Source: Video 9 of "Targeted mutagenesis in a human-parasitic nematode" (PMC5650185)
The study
The authors inject CRISPR-Cas9 components against the muscle gene unc-22 into the gonad of free-living adult females of the parasitic nematode Strongyloides stercoralis, and examine the descendants' DNA and movement. unc-22 encodes a large intracellular muscle protein. To test inheritance, infective larvae from injected mothers are passed through gerbils, and later generations are collected from the feces.

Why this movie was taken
It belongs to the inheritance test, in which worms are scored in nicotine, an acetylcholine receptor agonist. It shows one free-living adult female of the F2 generation, labelled "unc F2 adult" (descended from unc-22-targeted worms), after 8 min in 1% nicotine on an agar plate. A companion movie (Video S8) shows a wild-type adult female under the same conditions. Single panel, greyscale, with no fluorescent marker described. Scale bar 100 µm. No clock is printed, and the frame interval and duration are not stated.

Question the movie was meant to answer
What, if anything, does the body of this F2 adult female do after 8 min in nicotine?

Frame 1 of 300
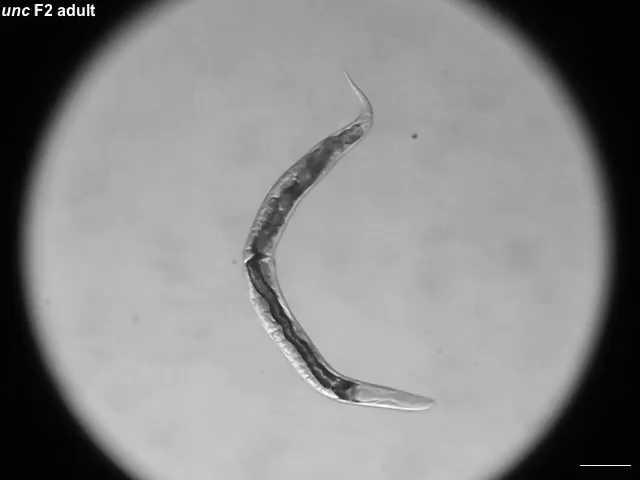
This is a free-living adult female *Strongyloides*, whose movement depends on longitudinal body-wall muscle pulling against a flexible cuticle and pressurised body. Her head is the blunt end, where the clear pharynx meets the dark, granular intestine; the body ends in a thin, pointed tail. The paler tissue beside the gut is probably gonad, and the pinched region at mid-body is probably at or near the vulva.

In nematodes generally, motor neurons release acetylcholine to contract muscle on one side while the opposite side relaxes, so bends travel along the body. Nicotine bypasses that timing by activating muscle acetylcholine receptors directly; in wild-type *C. elegans*, the usual result is sustained contraction and paralysis. *unc-22* encodes twitchin, a giant protein of the thick filaments that regulates contraction and relaxation. In *C. elegans*, its loss makes muscle twitch, and nicotine exaggerates this. The test is therefore whether this descendant's muscle holds still or keeps twitching under constant stimulation.

After 8 min in nicotine, she lies in an open C, angled at mid-body and hooked near the tail, so bending is uneven along her length. A single posture cannot separate steady contraction, twitching or ordinary movement, nor reveal her genotype; the coming frames must show whether her muscle lengths change.

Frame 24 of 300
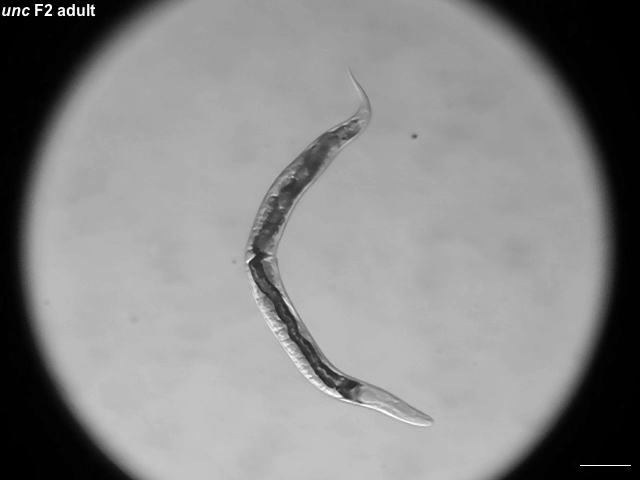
Her muscle is still shortening and relaxing at both ends, so nicotine has not locked it into one steady contraction. The head swings about a hinge near the pharynx–intestine junction. It bends toward the inside of the C, straightens outward by frame 13, bends inward again by frame 16 and is outward again by frame 24. Such reversals require the balance of tension between opposite sides of the neck to shift repeatedly.

The tail takes part in the first swing: its tip moves inward by about 25 µm by frame 6 and is back by frame 12, as the head reverses too. After that it shifts less. The mid-body angle changes by only a few degrees, no wave travels down the body and she makes no clear progress across the agar. The neck moves most, but the posterior body is not held rigid; inner muscle near mid-body and the tail probably shortened briefly, though a stiff trunk could have carried the tail.

Repeated jerking fits muscle lacking normal twitchin control, but residual nerve-driven movement would look similar. Rapid, irregular twitches that differ between regions would favour the muscle explanation.

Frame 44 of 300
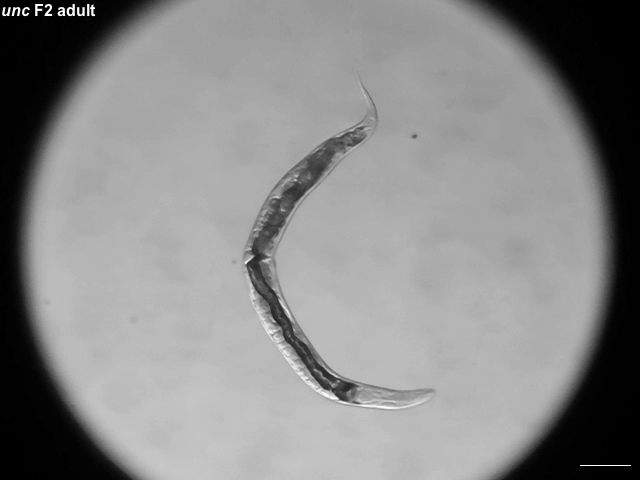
Her posterior muscle changes length again, this time in a larger flexion that accompanies a deep bend of the neck. The head first jerks a further 20 µm outward at frame 25, then stays outward to about frame 31, flicks inward by 34, returns outward by 37, and swings inward through 41 to its deepest bend so far here at 44. Over the last few frames the posterior half also flexes about mid-body, carrying the tail tip roughly 30 µm toward the head and tightening the C.

Muscle on the inner side of the C probably shortened at both ends nearly together, while the anterior trunk stayed almost still. Normal crawling would pass bends from one region to the next, and she still makes no progress. The uneven size and timing of these bends fit twitchin-deficient muscle firing under nicotine, but a nerve-driven contraction could look the same. Posterior flexion that keeps step with the neck is weak evidence; repeated, independent jerks would be stronger.

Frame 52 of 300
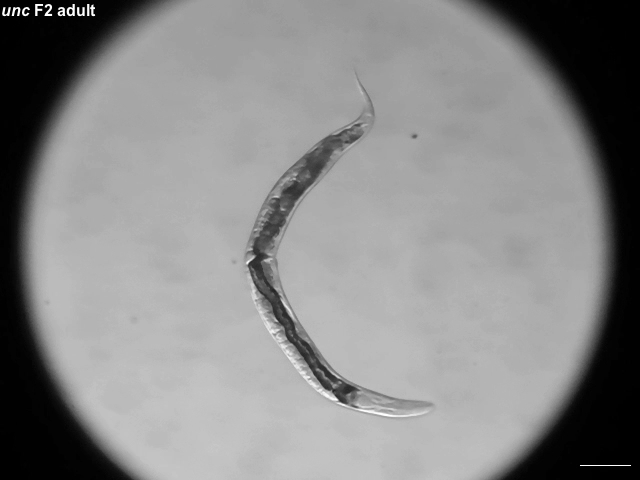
The inner-side contraction lets go, most clearly at the head, so these bends are transient and her neck muscle can still relax under nicotine. The head holds its deep inward bend through about frame 47, swings outward by roughly 30 µm by frame 49, then stays there through 52. The tail-bearing half opens only slightly, by about a third of that distance at the tip, and the mid-body angle barely changes.

The hold, quick release and new hold suggest a sudden shift in tension across the neck. Inner muscle probably relaxed, though outer muscle pulling harder would look the same. Both ends close and then open at about the same time, which weakens the idea of independent twitches and leaves room for a shared nerve-driven contraction. Still, no bend passes along the trunk and she does not advance, so this is not effective crawling. The release argues against complete rigid paralysis, but alone it does not show loss of twitchin.

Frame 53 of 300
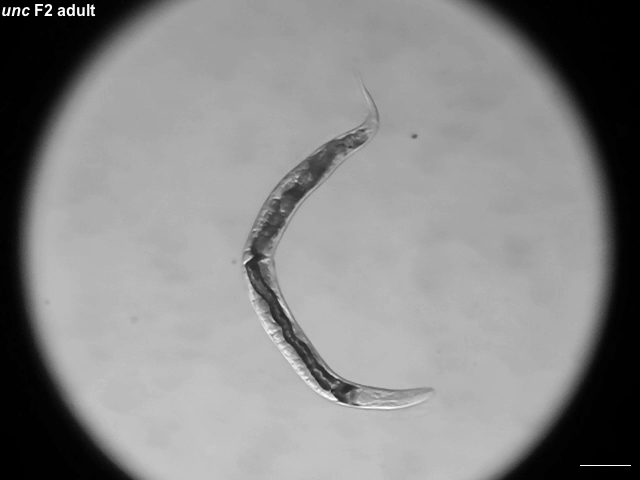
Her inner-side muscle contracts again, abruptly and at both ends of the body. After holding still through frame 52, the head swings back inward by about 30 µm in a single frame, undoing the earlier release. The tail region moves inward by roughly half that distance while mid-body shifts slightly outward, so the C closes a little. Faint doubled edges at the head and tail suggest they moved during this frame, so which end began first cannot be resolved.

Inner body-wall muscle probably shortened in both halves nearly together, although some of the tail's movement may be passive as the stiff body pivots near mid-body. Another sudden, near-simultaneous flexion, again without a travelling bend, looks more like a recurring jerk than crawling. Weak control of contraction without twitchin could produce it, but so could a shared burst of nerve activity; repetition strengthens the case for jerking without identifying its source.

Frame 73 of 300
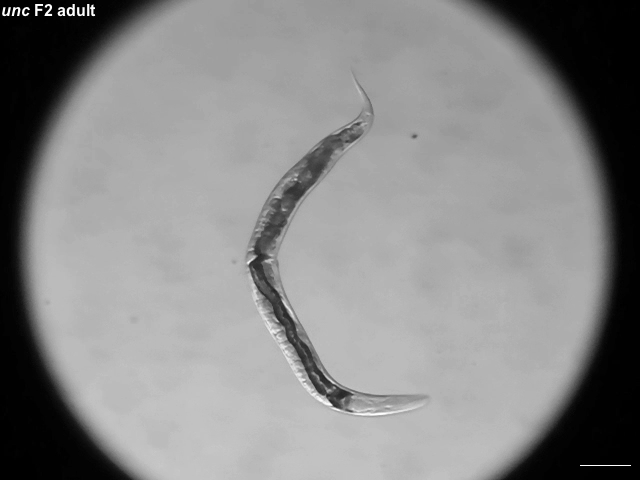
Her body-wall muscle is now relaxing slowly along the trunk, while both ends make quicker movements. Through frame 63 the C opens only slightly, as mid-body creeps inward and the tail-bearing half eases outward. The head then flicks outward by about 15 µm at frame 66, swings most of the way back by 70, and stays nearly there at 73. The tail tip follows a similar but smaller path, out by about 10 µm at 66 and briefly back in at 71 before easing out again.

The trunk just behind the pharynx does not follow that return. It stays at its more outward position, so the bend at the pharynx–intestine junction sharpens while mid-body stays slightly more open. Inner neck muscle probably shortened as trunk tension fell, so neighbouring regions can change length separately even while the two ends keep roughly in step.

Locally timed jerks without forward progress fit twitchin-deficient muscle in nicotine, but the reversals could still be driven by motor neurons.

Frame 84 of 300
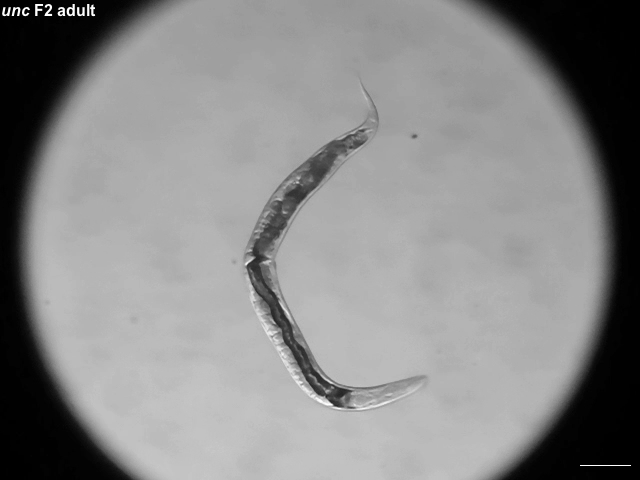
Her inner-side muscle shortens again, this time in an uneven sequence in which the posterior half snaps first and the neck follows. She is nearly still through frame 78. At 79 the tail region jerks inward within one frame, the tip by about 15 µm, as mid-body shifts slightly outward and its angle closes by a few degrees; the head moves less than 10 µm. The head then holds before swinging inward mainly between 81 and 84, ending about 40 µm from where it began. The neck bend sharpens at the pharynx–intestine junction, while the trunk just behind it changes little.

By 84 the tail tip has moved about 25 µm. The tail hook is mostly carried along with its shape intact, so the active shortening probably lies near mid-body.

Both ends close, but not in step: most of the tail's movement precedes most of the head's. Staggered, uneven contractions without a steady travelling wave fit twitchin-deficient muscle under nicotine. However, motor neurons driving the two regions with an offset could look the same.

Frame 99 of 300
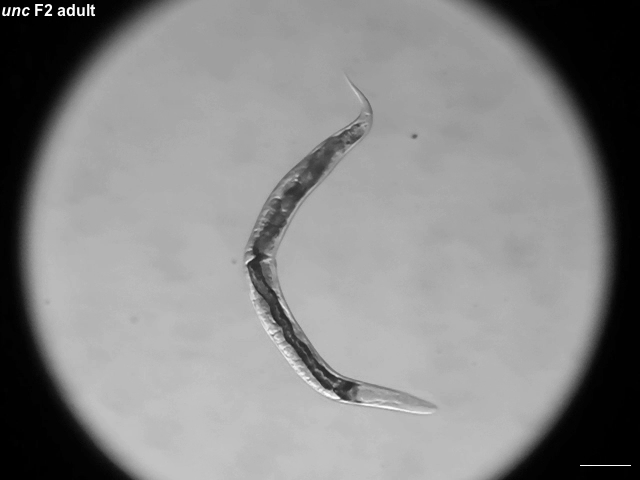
Her neck muscle lets go of the deep inward bend in two steps separated by an unsteady hold, so tension falls abruptly rather than decaying smoothly. The head swings outward by about 35 µm by frame 87, hovers through 97 apart from a brief outward flick of about 15 µm at 92, then swings roughly another 30 µm by 99. That second step makes the bend at the pharynx–intestine junction shallower, though a clear bend remains, while the trunk just behind it shifts slightly inward.

The tail region follows a different course. It opens with the head at 87, but closes again by frame 91 while the head stays out, then eases outward from about 94, before the head's second step, and its hook sharpens slightly. The hook curves opposite to the C, so local outer-side muscle probably shortened while the posterior trunk relaxed.

This offset timing weakens the case for a single drive shared by both ends, though neck motor neurons could still produce the head steps. Step-and-hold changes without a travelling wave fit twitchin-deficient muscle, and they argue against steady nicotine paralysis.

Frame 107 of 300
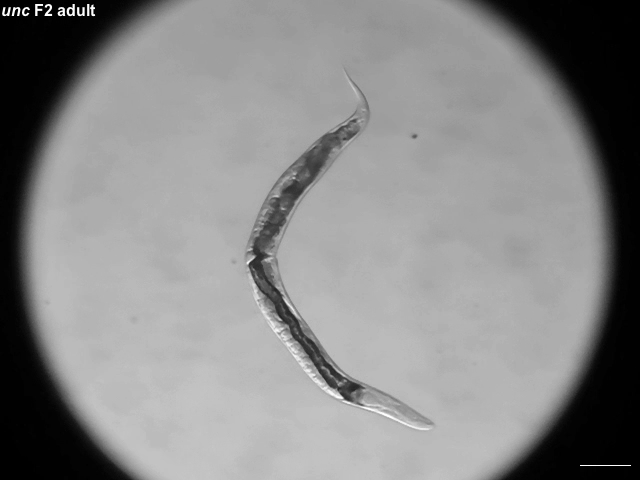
Her neck keeps giving way outward, so the tension released at frame 99 is still falling, again in steps. The head eases out by frame 100, shifts again at 103, pauses through 106 and moves once more at 107, about 35 µm in all. The bend at the pharynx–intestine junction becomes visibly shallower.

The posterior half drifts outward by only about 10 µm, keeping its tail hook, while mid-body edges inward. The C thus opens at both ends, mostly at the neck. Inner neck muscle is probably relaxing in bursts, although outer muscle pulling harder would look the same; the tail's drift may be partly passive.

Muscle that still lengthens is not rigidly paralysed. But this is a release rather than a twitch, and either twitchin loss or fluctuating motor-neuron drive could produce it.

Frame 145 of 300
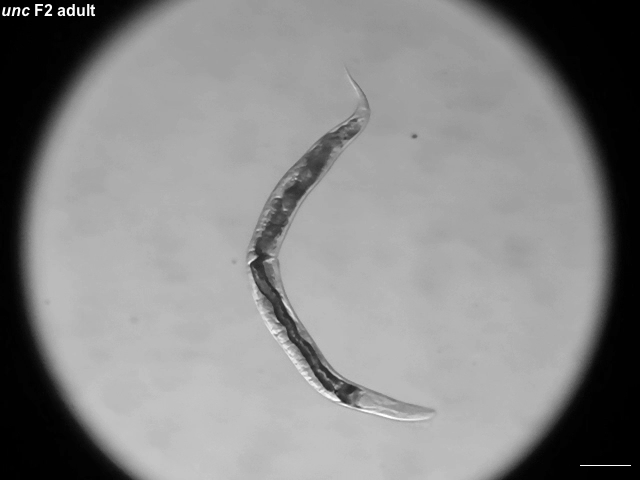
Her neck muscle now pulls actively in the outward direction, then reverses. After brief inward returns at about 109 and 115, the head is about 40 µm outward of its position at 107 by 120. The pharyngeal region now curves opposite to the C. Relaxing inner muscle alone would be expected only to straighten a pressurised body, so outer neck muscle probably shortened; the release described at 107 may have been the start of this pull.

The head jerks back by more than 30 µm between 122 and 124, flicks out again at 127–128, returns by 129, stays within about 10 µm through 139, then bends inward by roughly another 35 µm by 145, when the pharyngeal region no longer curves outward.

The posterior half is not quiet. The tail tip swings outward by about 20 µm by 122 and back inward by 30 µm by 131, reclosing abruptly at 129 with the head, before easing out again. Mid-body itself shifts only a few micrometres.

Muscle on both sides of the neck can therefore still contract, which argues against a fixed contracture there. Uneven jerks at both ends fit twitchin loss; alternating head bends alone could be residual motor-neuron foraging movement, but that would not readily explain the tail's share.

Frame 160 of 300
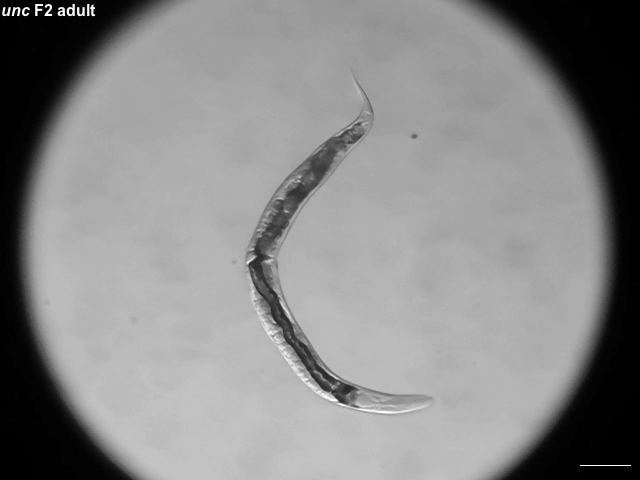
Her neck muscle makes a brief outward jerk, then pulls past its starting point into a deeper inward bend. The head stays nearly still through frame 147, swings outward by about 30 µm at 148, holds to 150, is back near its start by 153, and bends inward by roughly another 20 µm by 155. It then holds close to that position, with only small drifts, through 160.

The tail end shifts slightly outward by 150 as well, then inward by about 15–20 µm by 152, while mid-body edges outward and the hook persists. The C therefore opens and recloses at both ends, though mostly at the neck, and some of the tail's shift may be passive pivoting of the stiff trunk. At 157–158 the thin tail then flicks a little farther inward and springs back at 159 while the head stays almost still, so local tail muscle probably acted by itself.

A fast out-and-back movement followed by a hold, and a separate tail flick, are more twitch-like than the slower releases and fit poorly regulated contraction without twitchin. The joint timing of the larger movement, however, still permits shared motor-neuron drive.

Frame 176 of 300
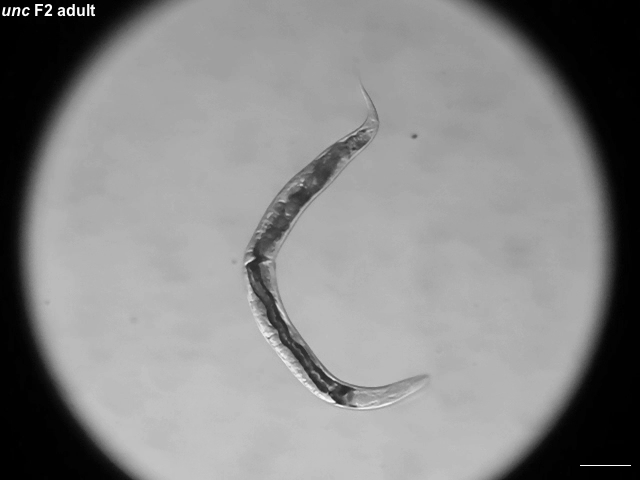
Her inner-side muscle contracts in a series of jerks, the last the largest, and most of the shortening is in the neck. The head and tail region flex inward together at frame 163, by about 15 µm each. The head gives that back by 168, flexes by a similar amount at 169 with little help from the tail, lets go again by 171 and stays nearly still through 173. It then swings inward by roughly 30–35 µm between 174 and 176, where its blurred edge suggests it is still moving. The bend sharpens at the pharynx–intestine junction, while the trunk just behind shifts little.

The tail tip also moves toward the head by about 20 µm during this late contraction, nearly all of it at 174, before most of the head's movement, and mid-body edges outward. The C closes at both ends, with the hook slightly relaxed. Inner muscle near mid-body probably shortened too, although pivoting of a stiff trunk could carry the tail.

Repeated small flexions, a pause, then a larger jerk show that her neck muscle still has shortening in reserve, so it was not maximally contracted. This fits twitchin loss under nicotine, but largely paired closure still allows a shared motor-neuron burst.

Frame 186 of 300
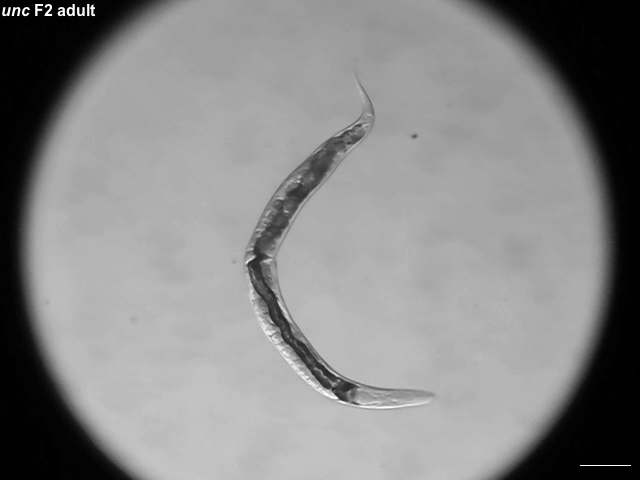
Her inner neck muscle gives up its sharp contraction within about two frames, so the jerk at frame 176 was brief. By frame 178 the head has sprung outward by about 35 µm, nearly undoing that jerk and leaving a shallower bend at the pharynx–intestine junction. The tail region eases outward over the same frames, reaching its limit at about 179, while mid-body barely moves.

A weaker contraction follows, this time mainly posterior. The tail region moves inward first, at 180, and by 182 its tip has shifted about 20 µm, while the head closes by only about 13 µm, mostly at 181. By 186 both have largely reopened. Posterior inner muscle probably leads here, since a tail that moves earlier and farther than the head is not simply carried along with the neck's bend, though the trunk could still pivot.

A fast rise and fall of tension, then a smaller repeat that starts at the other end, resembles twitching and fits poor control of contraction without twitchin. Yet both ends still change within a few frames of each other, so a shared motor-neuron burst remains possible.

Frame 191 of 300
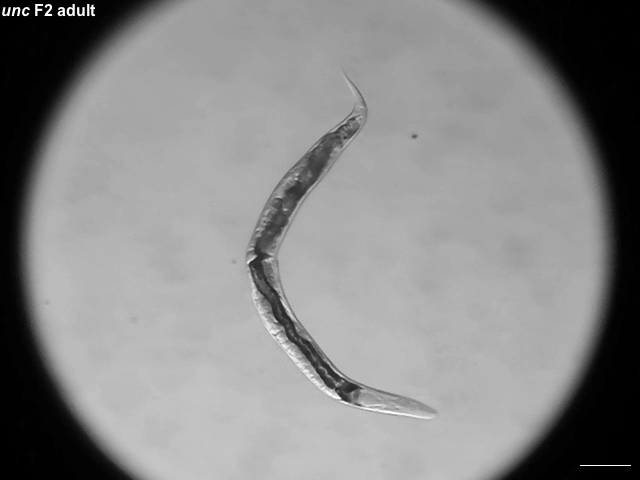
Her neck and posterior trunk now open almost together in one step, releasing the C faster than the gradual easing seen elsewhere. An inward flexion comes first: the head moves in by about 15 µm at frame 187 and gives back roughly half of that through 190, with the tail barely moving. Then, within the single frame to 191, the head springs outward by about 40 µm, and the tail tip by about half that.

The bend at the pharynx–intestine junction becomes much shallower, and the neck does not clearly curve the opposite way. Sudden release of inner-side tension, with recoil of the pressurised body, is therefore enough to explain the movement, although outer muscle may also have pulled. The tail hook is mostly carried outward as the mid-body angle opens slightly, so its shift may be partly passive.

Tension can thus drop as abruptly as it rose at frame 53. This jerkiness fits twitchin loss, but the shared timing still allows a common motor-neuron cause.

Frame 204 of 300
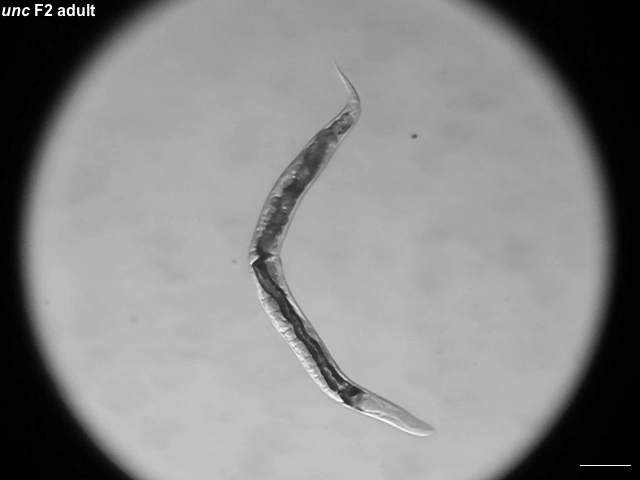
Her inner-side tension flickers off, returns, then drops further, so release comes as repeated jerks. After the opening at frame 191 the head creeps slightly inward through 195, flicks outward by about 15 µm at 197, and is back by 200. It then springs outward by roughly 35–40 µm by 202 and holds there through 204. The tail end opens, recloses and opens again over much the same frames, easing a little farther outward after the head has stopped.

The bend at the pharynx–intestine junction ends shallower but still follows the C, so relaxing inner muscle could account for it, though outer muscle may have pulled. Mid-body shifts slightly inward, as expected if the stiff trunk opens as a unit and partly carries the tail.

The brief out-and-back flick before the larger release is another twitch-like event, supporting poor control of contraction without twitchin. Matching timing at both ends still permits bursts of shared motor-neuron drive, but her muscle is clearly not rigidly paralysed.

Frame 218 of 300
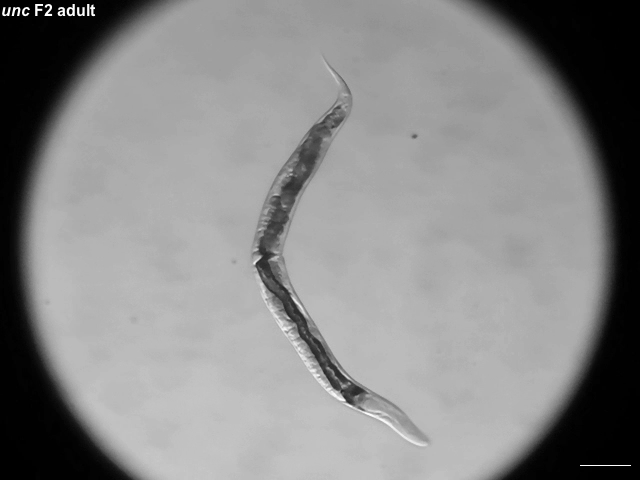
Her body opens, recloses and opens again, so inner-side tension is still repeatedly lost and regained. The head swings outward by about 25 µm by frame 209, has returned by 211 and stays through 213, then moves out by a similar distance by 218. The tail follows the same cycle, but is already well outward at 206 while the head is still moving, and at 218 it shifts as far as the head.

Mid-body shifts slightly inward and its angle opens, with the tail hook carried along; relaxing trunk muscle probably swings the posterior half as a stiff lever. In the neck, the pharyngeal region now curves outward beyond its hinge with the intestine. Relaxation alone would not be expected to produce that curve, so outer neck muscle probably shortened.

Two similar cycles without a travelling wave fit twitchin-deficient muscle in nicotine. Yet such a near-repeating, mostly shared pattern could equally come from rhythmic motor-neuron drive.

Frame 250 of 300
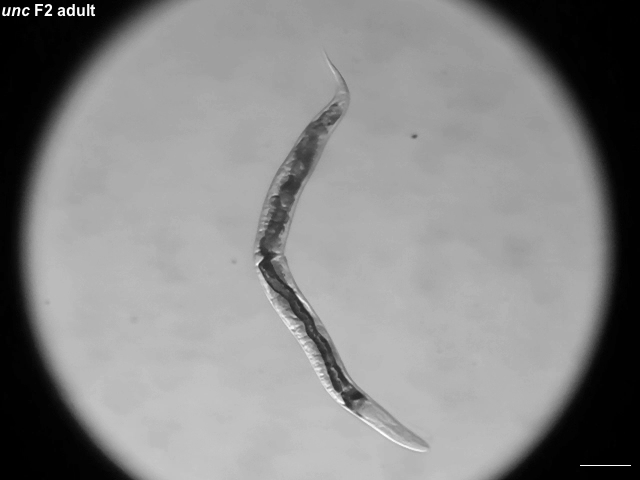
Her neck now alternates between opening and closing, so tension keeps shifting between its two sides. The head moves inward by about 20 µm by frame 223–224, outward by nearly 40 µm by 229, back in by 232–234, out again at 239, inward by about 30 µm at 245, and about 25 µm outward by 250. At 229 and 239 the pharyngeal region curves opposite to the C, so outer neck muscle probably shortened.

At 250 the head lies only about 10 µm from its position at 218, but the pharyngeal region is nearly straight instead of curving outward. The hinge with the intestine is about as bent as before, while the trunk just behind it has tilted outward by several degrees. Different muscle states can thus hold the head in nearly the same place.

The tail closes with the head at 223–224 and 245 and opens with it at 229. Around 237, though, it closes by roughly 10 µm while the head is already swinging out, and it only regains its earlier position by 239–240. The coupling is therefore incomplete, while mid-body barely moves. Persistent jerks in place fit twitchin loss under nicotine; this repeated alternation still allows motor-neuron drive.

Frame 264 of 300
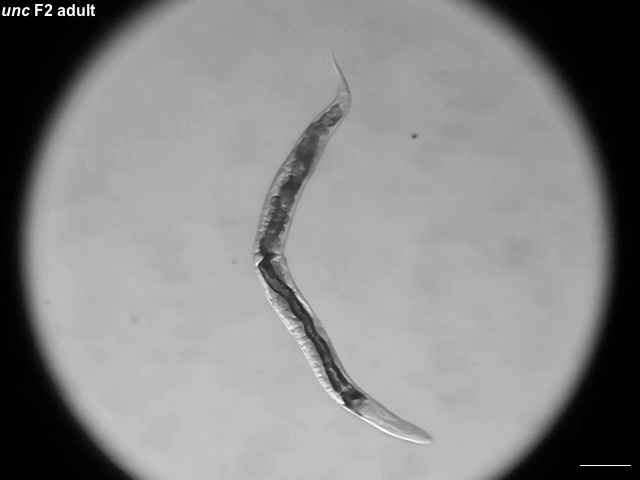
Her neck muscle jerks inward and lets go while the tail follows its own course, so the two ends do not share one cycle here. The head drifts outward by less than 10 µm through frame 255, then flexes inward by nearly 50 µm between 255 and 259, bending the nearly straight pharyngeal region with the C. By 262 it has swung back about 20 µm, and it eases slightly farther out by 264.

The tail does not clearly join the first part of the flexion. Its tip shifts inward by 259, then stays there or creeps farther in while the head reopens. The tip ends roughly 13 µm inward, but the bend at the hook moves only about a third as far. The hook is therefore opening locally, probably as outer-side tail muscle relaxes, and not merely being carried by a pivoting trunk.

This separate timing strengthens the case for local, poorly regulated contraction without twitchin, though separate motor neurons could drive each end.

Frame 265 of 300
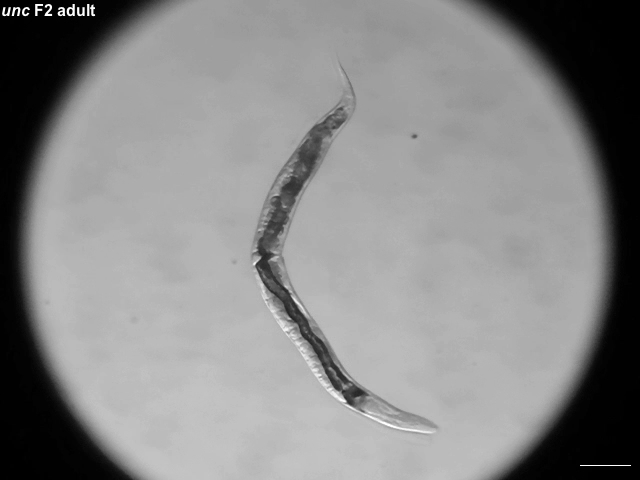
Her inner-side muscle contracts again in a single frame, and both ends close together, so the coupling that was lost at frame 264 has returned at once. The head jerks inward by about 25 µm, reversing much of its recent release. The pharyngeal region swings inward as one piece, keeping nearly the same curve, so the flexion lies mostly in the anterior trunk just behind it. The tail tip moves inward by a little over 10 µm, and mid-body edges outward by about 5 µm as its angle closes by a few degrees.

The tail hook travels inward with the tip and largely keeps its shape, unlike its local opening before. Inner muscle near mid-body probably shortened and swung the posterior half as a lever, with separate shortening in the anterior trunk. Faint doubled edges at both ends hide which began first.

Such an abrupt rise in tension, like that at frame 53, fits twitching without twitchin, but its shared timing tempers the previous note's case for local contraction and still permits a common motor-neuron burst.

